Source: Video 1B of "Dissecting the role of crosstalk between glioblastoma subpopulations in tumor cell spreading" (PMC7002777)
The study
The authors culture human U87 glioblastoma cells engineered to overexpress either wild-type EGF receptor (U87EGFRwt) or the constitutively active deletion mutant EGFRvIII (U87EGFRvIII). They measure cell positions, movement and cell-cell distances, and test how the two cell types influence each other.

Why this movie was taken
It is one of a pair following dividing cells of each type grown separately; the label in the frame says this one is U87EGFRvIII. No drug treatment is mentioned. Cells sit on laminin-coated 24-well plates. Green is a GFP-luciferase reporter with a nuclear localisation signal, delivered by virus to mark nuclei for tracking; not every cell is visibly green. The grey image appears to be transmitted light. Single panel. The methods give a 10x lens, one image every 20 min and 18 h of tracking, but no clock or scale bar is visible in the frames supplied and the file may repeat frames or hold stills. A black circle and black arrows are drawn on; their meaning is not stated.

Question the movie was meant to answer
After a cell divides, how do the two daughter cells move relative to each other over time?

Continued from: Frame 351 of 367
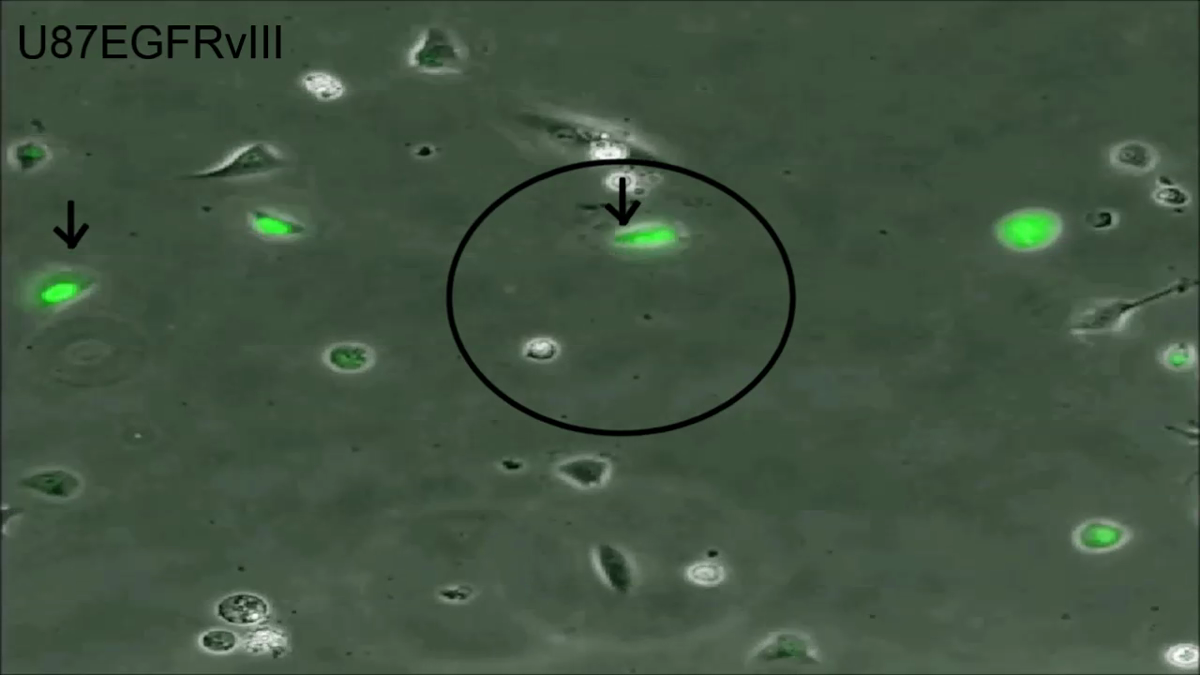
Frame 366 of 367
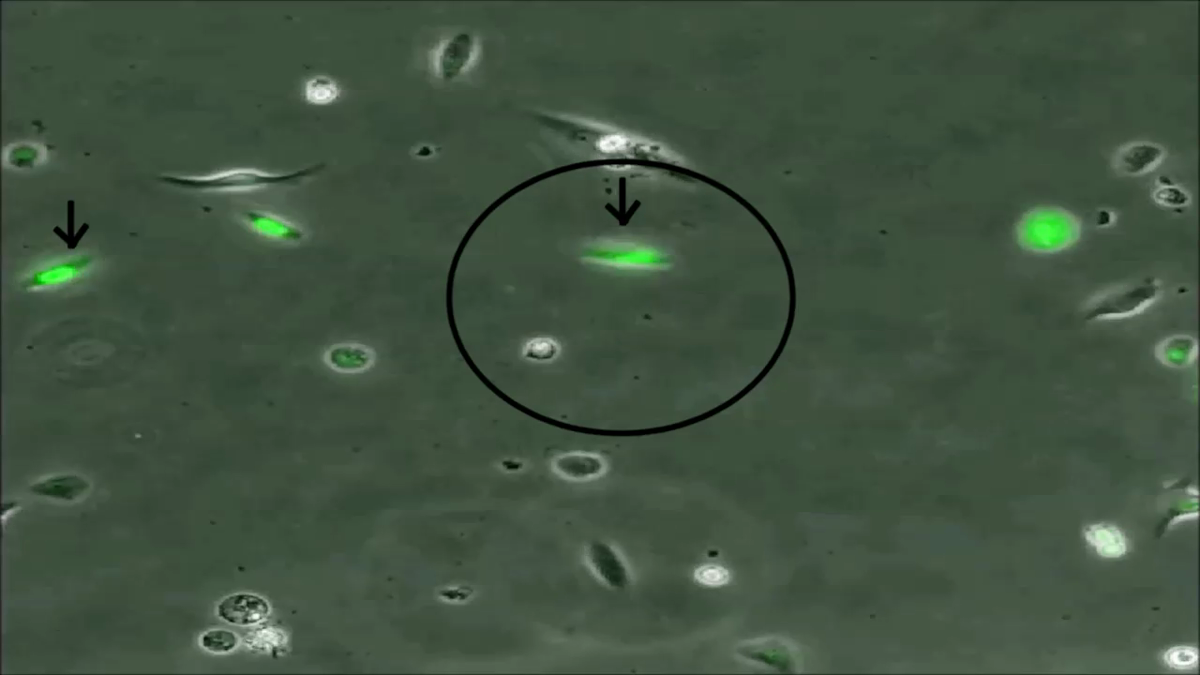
The sisters end the movie well apart but no longer separating: the gap between their nuclei is nearly unchanged as both become slender. The right-hand sister stretches a thin end toward its sibling while its nucleus lags, so a new protrusion probably gripped laminin before the rear released. The left-hand daughter narrows and veers sideways. Across the movie, their dispersal came in bursts, mainly from the left-hand daughter, broken by stalls and shared drift.

At the lower right, another GFP-positive cell shrinks, becomes highly refractile and turns irregular and lobed in the last image, while its nuclear GFP fades to a faint, diffuse signal. This does not match the sisters' birth, when each daughter kept a sharp GFP patch. Blebbing, perhaps with death and reporter leaking out, is therefore likelier than cytokinesis, though one image cannot exclude an uneven division. The round positive neighbour, still bright with GFP, moves outward without a furrow.

The dying cell is drawn up against the elongated cell above the circle, perhaps by adhesion or uptake. The spindle-shaped GFP cell's partner stretches into a long, thin bipolar form, while a cell near the right edge retracts its thin process.

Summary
U87EGFRvIII cells move on laminin by extending processes, gripping at both ends, then pulling nucleus and body toward whichever end holds. Actin protrusion, integrin adhesion and myosin contraction probably drive this, though none is labelled. Cells often round and respread without dividing. The frames carry no clock, so times are frame numbers. The file holds about 63 distinct images for unequal numbers of frames, and frames 13–15 replay the opening image.

The tracked GFP-positive mother jumped forward, crept back, and rounded at frame 40 but respread by 47. It rounded again at 64, was two cells by 76, and its daughters flattened, lost contact by 88 and sent processes outward. Their nuclear gap widened quickly to frame 105 and unevenly to about 150, fell back by 167, widened by half by 208, then grew in smaller steps with further stalls. At the end they lay between four and five times farther apart than at frame 88. One daughter made long outward bursts; the other first moved outward, then repeatedly lost its front and ended net displaced toward its sibling's side. A refractile body in the circle stayed exactly in place, so stage drift does not explain this.

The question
After division the sisters do not stay together. They touch at 76–87 and are separate by 88, two images after they first appear as two cells, or about 40 min if each new image is one 20-min step. They first move in opposite directions, then disperse in bursts broken by pauses, reversals and shared drift (stalls by 167, 270 and 366). By the end they are at least six cell lengths apart, entirely through one daughter's net travel.

The movie answers clearly for this pair but only partly for the cell type. It shows one well-identified division. A refractile pair near the field edge also parted, and one member had left the field by frame 47, but it was never seen dividing. In the paired wild-type movie, the circled daughters stay touching or joined by a thin strand until near the end and finish roughly two cell lengths apart. That agrees with weaker dispersal, but it is one pair at an unmatched pace and higher local density. That EGFRvIII causes dispersal still requires many pairs and comparison with unrelated cells.

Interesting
1. Sister asymmetry. One daughter kept re-forming an outward front; its sibling mostly reshaped in place. In MCF10A cells oncogenic Ras–ERK signalling makes sisters respread unequally, but that difference resolves in interphase (PMC7614879); here both flattened together and diverged later. Sisters may inherit different receptor, adhesion or centrosome states, but chance or local laminin could suffice. I am sure of the difference here, not of its cause. Test: track many sister pairs with live EGFRvIII and paxillin reporters, comparing them with randomised tracks.

2. A round cell that travels. The positive neighbour moved outward from about frame 100 to the end while rounded, oval or angular, and never visibly divided. Its GFP rose by about half after frame 138 without its centre-to-edge pattern changing, and it stayed broadly rounded for some 45 images, against the mother's two before she split, so ordinary mitosis is unlikely. It could be migrating in an amoeboid way or be weakly attached. I am sure of the movement, unsure of its state. Test: histone and membrane reporters, a death dye, and ROCK inhibition.

3. Reversible rounding. The mother rounded fully once, and shortened into a compact shape once, before the rounding that led to division, probably through adhesion failure under tension. I am fairly confident that rounding alone misidentifies mitosis here. Test: a histone reporter with traction-force imaging, varying laminin density.

